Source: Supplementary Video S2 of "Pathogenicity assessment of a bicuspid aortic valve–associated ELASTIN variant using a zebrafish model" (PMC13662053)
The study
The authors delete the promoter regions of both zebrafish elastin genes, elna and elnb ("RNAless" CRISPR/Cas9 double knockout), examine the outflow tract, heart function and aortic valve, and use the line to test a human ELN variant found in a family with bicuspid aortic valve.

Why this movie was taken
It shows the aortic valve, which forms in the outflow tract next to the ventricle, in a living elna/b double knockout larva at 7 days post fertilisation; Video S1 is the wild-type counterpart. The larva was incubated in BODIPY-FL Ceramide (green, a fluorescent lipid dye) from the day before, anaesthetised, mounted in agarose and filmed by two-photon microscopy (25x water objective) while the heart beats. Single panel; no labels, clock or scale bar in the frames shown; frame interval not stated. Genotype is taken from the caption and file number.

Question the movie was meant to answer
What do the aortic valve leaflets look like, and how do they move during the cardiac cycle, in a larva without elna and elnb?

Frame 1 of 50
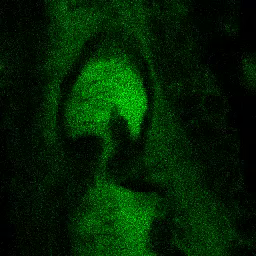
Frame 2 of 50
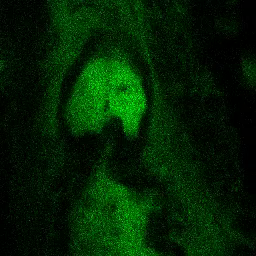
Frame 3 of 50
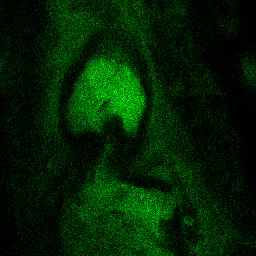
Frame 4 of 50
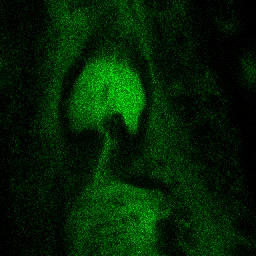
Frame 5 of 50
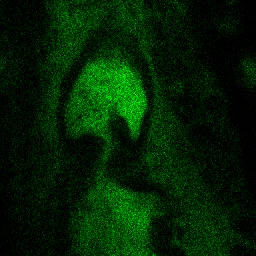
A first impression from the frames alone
The knockout bulbus stays full and hardly swells or recoils although the ventricle clearly pumps. Seen: the bulbar lumen keeps nearly the same width in open-valve frames (1, 5, 24, 50) and closed-valve frames (3, 22, 30, 41), while the ventricle changes width strongly every beat. The earlier notes put the change at about 8%, against about 44% in the wild-type movie, which is not shown here. Known: elastin gives the bulbus its recoil, and elnb loss has been reported to leave misplaced heart muscle there. Inference: the wall may be stiff, or already stretched to the limit of its compliance. Little stored volume would then return in diastole, making gill flow more pulsatile. Low stroke volume or an off-centre plane could also explain it.

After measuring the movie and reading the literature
Elastin-less fish outflow chamber barely swells each beat
In one zebrafish larva without elastin, the elastic chamber just after the heart widened by only 3–6% in each of 13 beats, against 21–37% in each of 11 beats in one normal larva, although the ventricle beside it kept contracting.

The bulbus arteriosus is the elastic chamber into which a fish ventricle empties; it swells with each ejection and recoils to smooth flow to the gills. The reader noted that in a larva lacking both elastins it hardly changes size.

The tests that would settle why (volume in 3D, stroke volume and pressure in the same larva, resting diameter in a stopped heart, more larvae) cannot be run here. What can be counted is clear. In 13 of 13 knockout beats bulbar width changed by 2.8–6.3%; in 11 of 11 wild-type beats by 21–37%, with no overlap. The knockout ventricle, in the same frames, changed by 20–32% in 13 of 13 beats. Phase-fitted widths agree (3.5–6.8% against 31–42%), adding noise to the wild-type movie does not remove its pulse, and area (15% against 50%) and outer wall motion (about 1 against 7 pixels) follow. All beat phases are sampled and drift is at most half a pixel. The small knockout pulse is real and falls when the ventricle is smallest. This is still one larva per genotype.

The cause is untested. Loss of wall elasticity is the obvious candidate: knocking down either elastin gene reduces bulbar deformation (PMC4735684). But a measurement speaks for a rival. The knockout valve canal stays 9–13 pixels wide throughout, without clear systolic opening, against 18–34 in wild type, and the paper reports lower stroke volume. Less inflow would also mean less swelling. The ventricle's strong motion argues against this being everything, but width is not volume. The planes differ too: the wild-type section continues into the ventral aorta, the knockout section is a closed dome. An off-centre cut should exaggerate fractional swelling (inference), yet through-plane motion could mislead. A stiff wall and a pre-stretched wall cannot be told apart: wall-to-lumen ratio is 0.17–0.19, between wild-type diastole (0.26) and systole (0.09). Gill flow was not imaged.

The paper's text and legends use these movies only for leaflets and never mention the bulbus, compliance or recoil; its figures were not available. So this is an unreported, clear difference between two larvae, and a double-null example of a known consequence of elastin loss. Left as new is the size of the loss. Filming several larvae, with resting diameter in stopped hearts, would separate wall from inflow; if it repeats, bulbar pulse could serve as a further readout for testing human elastin variants.

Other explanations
(1) Too little blood entering, through a narrow dysmorphic valve: KO canal 9–13 px with no clear widening in systole, WT 18–34 px; stroke volume lower at 4 dpf. Against it as sole cause: KO ventricle width changes 20–32% in 13 of 13 beats, though width is not volume. About 0.3 as dominant cause; may well act together with the wall.
(2) Plane or orientation: KO section is a closed dome without the ventral aorta, WT runs into it. By geometry, an off-centre cut through a uniformly swelling chamber should show a larger fractional change (inference); swelling along the unseen axis or through-plane motion could hide it. About 0.1.
(3) Aliasing, raster skew, drift, noise or threshold: below 0.03.
(4) Individual variation, mounting, anaesthesia: cannot be excluded with one larva per genotype.
(5) Misplaced heart muscle in the wall, known after elnb loss: no marker in this movie, untested.

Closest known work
Nearest: PMC4735684 (opened), Moriyama 2016. elna and elnb morphants showed significantly reduced bulbar deformation distance by motion-vector analysis (n = 4), elnb loss also shortened its duration. Same: less elastin, less bulbar motion in living fish. Differs: single knockdown, motion vectors rather than lumen width, normal bulbar shape at that dose. Left as new: a size for the loss in a double null, in one larva.
PMC13125888 (opened): fibrillin mutants, minimum and maximum bulbar diameter at 7 dpf; triple knockouts have larger minimum diameter. Same kind of measurement, other genes.
PMC10217568 (opened, passages): elna mutant with elastin retained in the bulbus, valve defects; no bulbar pulse in passages read.
PMC12733013 (opened, passages): ElnB said to give the bulbus low stiffness; cites Matsuki 2025, a bioRxiv preprint I did not open.
PMC8596013 (opened, passages): trout bulbus compliance and connective tissue.
PMC8875079 (opened, passages): review of the windkessel role.
PMC8990920 (opened, passages): ltbp1/3 loss gives a dilated outflow tract.

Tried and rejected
Otsu area per frame and per-frame half-max widths: corrupted by dark blood cells, leaflets and noise; replaced by fixed-threshold edges with bootstrap and shuffle null and per-beat counts. Contour roughness: WT traces unstable, not used. Wall/lumen ratio as a test of pre-stretch: intermediate, not decisive. WT ventricle width: not measured, only its tip is in plane; beat-locked brightness modulation used instead, which does not measure stroke volume. Canal width went against a purely wall-based reading and lowered its probability. Figures could not be viewed.

